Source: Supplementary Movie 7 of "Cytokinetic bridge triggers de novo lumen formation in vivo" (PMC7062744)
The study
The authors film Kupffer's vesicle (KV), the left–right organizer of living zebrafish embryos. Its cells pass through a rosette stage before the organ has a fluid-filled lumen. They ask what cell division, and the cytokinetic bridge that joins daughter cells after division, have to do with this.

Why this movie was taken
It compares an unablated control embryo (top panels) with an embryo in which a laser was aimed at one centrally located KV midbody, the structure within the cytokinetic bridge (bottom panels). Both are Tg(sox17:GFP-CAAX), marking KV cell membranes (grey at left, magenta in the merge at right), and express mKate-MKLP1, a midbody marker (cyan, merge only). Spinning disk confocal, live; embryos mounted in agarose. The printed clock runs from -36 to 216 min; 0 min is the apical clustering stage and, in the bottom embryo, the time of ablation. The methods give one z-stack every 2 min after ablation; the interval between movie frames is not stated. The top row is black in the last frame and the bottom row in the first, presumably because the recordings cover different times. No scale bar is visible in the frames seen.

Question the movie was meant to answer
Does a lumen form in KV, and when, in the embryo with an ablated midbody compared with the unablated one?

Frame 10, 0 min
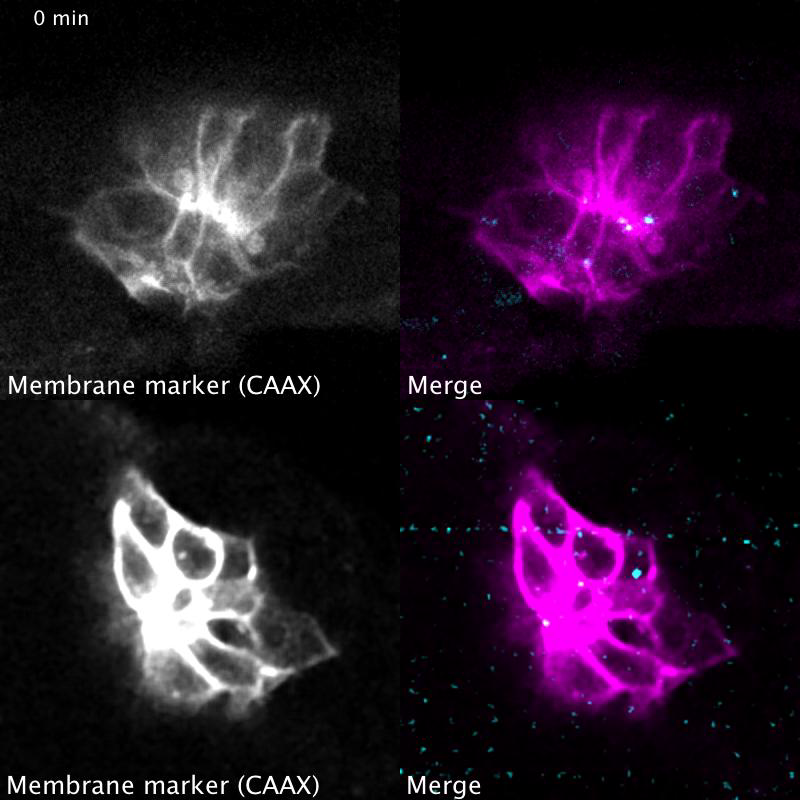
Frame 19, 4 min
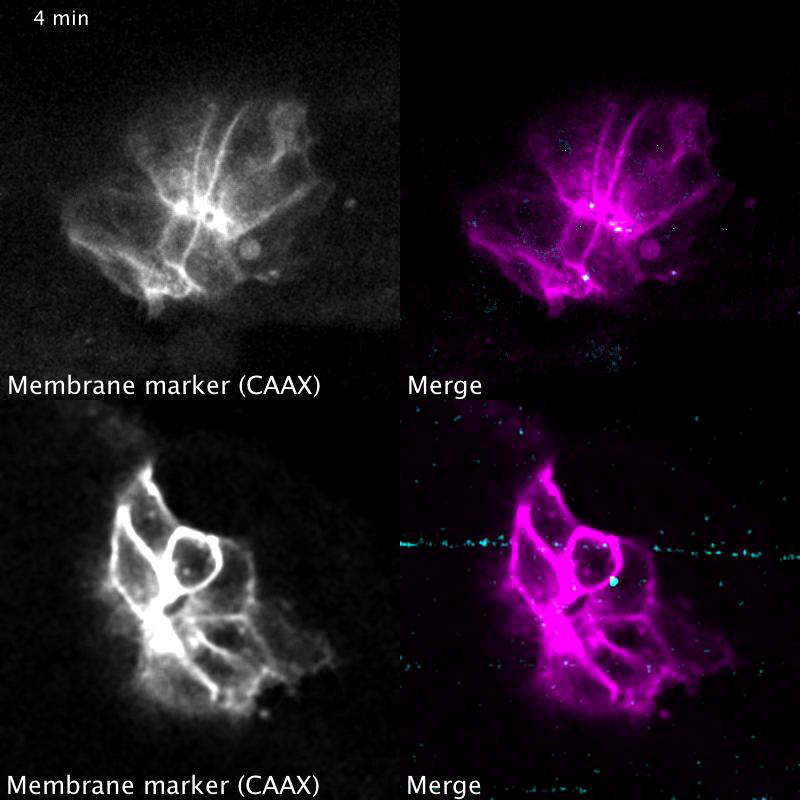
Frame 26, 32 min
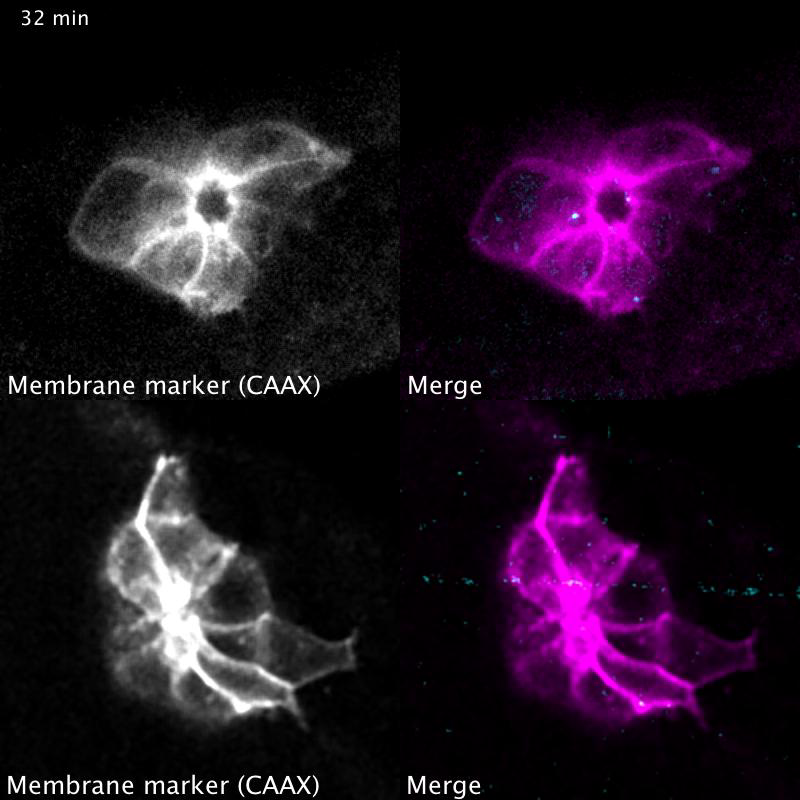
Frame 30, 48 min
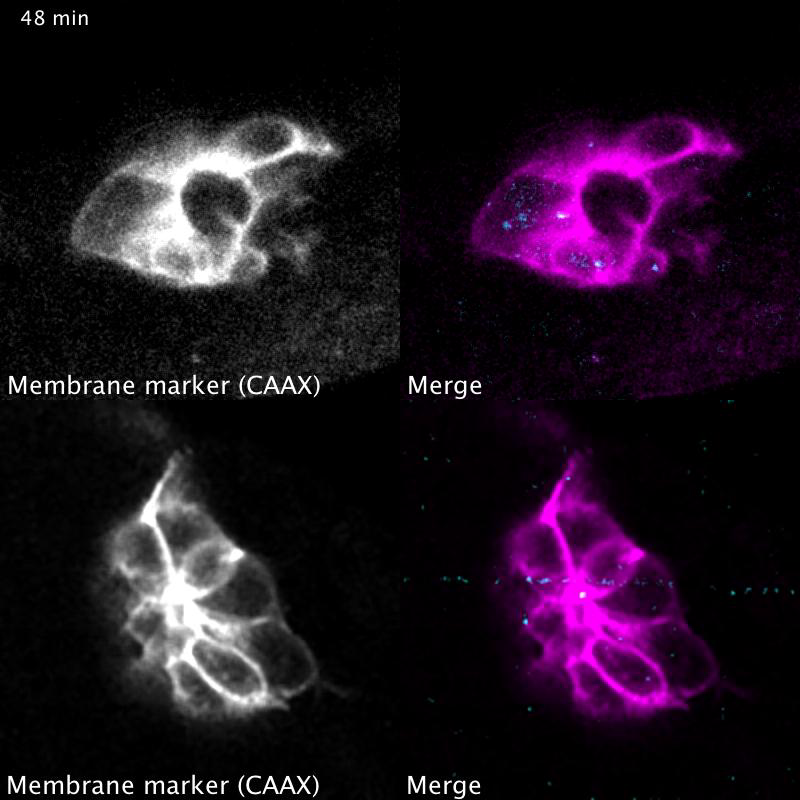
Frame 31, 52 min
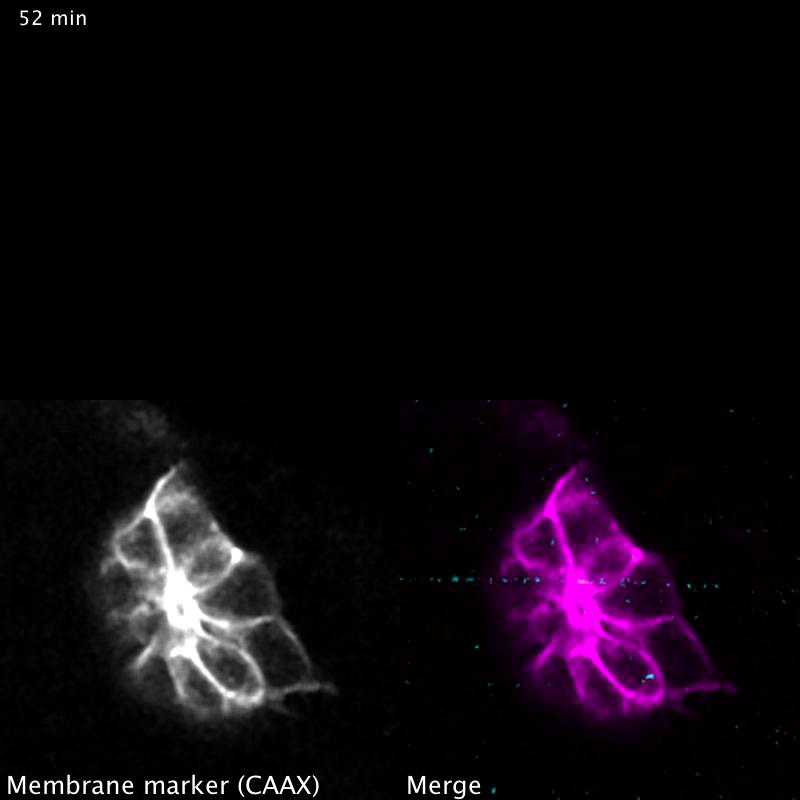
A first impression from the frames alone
A spared central midbody seems to stay at the apical focus from before the shot to 60 min, yet no lumen inflates. Seen: one small MKLP1 punctum below the round cell is present before the shot, survives it, and is visible at 8-12 min. A punctum sits at nearly the same place relative to the cells at 36, 44, 48 and 60 min, distinct from the horizontal noise line. Inference: this is probably one midbody that stayed for about an hour rather than a new arrival or recovered mKate. If so, having a midbody at the apical focus is not enough for opening. What matters could be a particular bridge, a connected bridge rather than a remnant, the number of bridges, or damage from the shot. The notes recorded the early and late puncta but did not link them.

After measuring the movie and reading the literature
A spared midbody, yet the organ stays shut
In one zebrafish embryo, after a laser destroyed one cell-division remnant in the left-right organ, a second remnant was still at the organ's centre 16 to 20 minutes later and a similar spot was seen there at 36 to 60 minutes, yet the organ did not inflate; whether the two spots are one object cannot be told from the movie.

What cannot be tested comes first. There is one ablated embryo and one displayed section, with no bridge marker. So whether the early and late spots are one object, whether it joins two cells, and why no lumen opens are all open.

What is seen: an MKLP1 spot sits at the apical focus below the round cell before the shot, survives it in every image, and is followed to 16 min, faintly to 20 min. It moves with the membranes while its distance to the camera noise line changes from 51 to 18 pixels, so it belongs to the tissue. A spot is then present in 5 of 7 frames from 36 to 60 min. No other place in frames 24-35 recurs more than twice, and shifting each frame's pattern at random reached five in 1 of 1,000 runs.

Several measurements count against one lasting midbody. Nothing is found at 24, 28 or 32 min. The late spot is as small as noise specks. It holds its place in the image field slightly better than among the cells, so attachment to cells is not shown. The round cell's outline shrinks away during the gap and membrane matching is poor; the section or the tissue has changed, which could hide the same midbody or bring in another. After registration the sites lie about 2.5 micrometres apart, by an inferred scale. Control midbodies also drop out: one of three is missing for five frames, then a spot is back near its place. I put one continuous midbody at about 0.5.

The firm half is already printed. Fig. 4b shows this embryo with this spot marked as an additional unablated midbody to 10 min. Supplementary Fig. 4 was also viewed. What is left as new is the spot at 36-60 min and the question of sufficiency. An hour at the focus is ordinary: Movies 5 and 6 show a bridge then its remnant there from about 34 to 94 min.

For biology this is a coexistence in one embryo: an MKLP1 spot at the focus while no large lumen opened. The shot darkened a wide patch, so damage at the focus is a live rival, although the paper's cytosol and interface shots still gave lumens. Later work on removing dividing cells is compatible with bridge number mattering, without testing it. 'No lumen' also needs care: a dark pocket of roughly 3-6 square micrometres shows in the focus in most frames from 36 to 68 min, and mean growth in the paper's KV-midbody group was low, not zero.

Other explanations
1. A different midbody at the same focus, from another plane or newly delivered. For: 24-32 min gap, change of section, other specks near the focus at 8-12 min; midbodies gather at the centre. Against: within about 2.5 um of the early site. About 0.3.
2. Noise or a blinking fixed pixel. For: noise-like size; spread smaller in the field (2.0 px) than in cell coordinates (3.0-3.9 px), so this test favours the rival. Against: recurrence exceeded the shift null in 999 of 1,000 runs; a fixed pixel should not be absent in 7 of 12 frames, though blinking is possible. About 0.15 for the late spot; excluded for the early one.
3. Recovered mKate at the ablated midbody. For: the paper says failed ablations recover, and weak specks lie lower in the focus at (544,640), (538,639), (566,659) at 8-12 min, so recovery there is not excluded. Against for this spot: it lies at the spared site, about 52 px from the target. About 0.05.
4. Why no lumen: damage around the shot. For: GFP darkens over a wide patch at frame 14. Against: the paper's cytosol and interface shots still gave lumens, but they were not at the focus. Not separable here.
5. Opening delayed or very small rather than blocked: the pocket, and Fig. 4e-f, where mean growth after KV-midbody ablation is low but not zero.

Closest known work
Nearest: PMC7062744 (source, opened): same embryo and spared midbody to 10 min, same failed lumen. What is left as new is only the spot in 5 of 7 frames at 36-60 min and the sufficiency question. Its Movies 5 and 6 (opened): a bridge then its remnant at the apical focus from about 34 to 94 min while the lumen forms, so an hour-long stay is ordinary; no ablation.
PMC12148018 (passages opened): removing mitotic cells reduces KV lumen, the first four divisions are needed for the rosette, and the rosette is linked by bridges; compatible with number mattering, but whole cells were ablated and I saw no tracking of a spared midbody in the passages. It restates that midbody ablation prevents lumen initiation.
PMC10212091 (searched inside for 'bridge' and 'midbod'): hits only in the reference list.
PMC4976216, PMC5117205, PMC9237387 (abstracts only, not opened): midbody-linked lumen formation in cultured epithelial cells and mussel embryos; no test of a spared midbody seen in the abstracts.

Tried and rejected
Fixed pixel for the early spot: rejected by its changing offset to the noise line. For the late spot the co-movement test came out against cell attachment (field spread 2.0 px, cells 3.0-3.9 px), so that argument was dropped. Uniform null (0 of 2,000) replaced as main test by the shift null (1 of 1,000). Identifying the late spot by size or brightness: fails. Bridging 24-32 min by membrane registration: too poor to decide. Filled-hole count of the dark pocket missed a visible pocket and was discarded; a black top-hat found it except in frames 30 and 32, where it locked onto another place. Following the spot past 60 min: the section shifts at 72 min and no lasting spot is found; not informative.

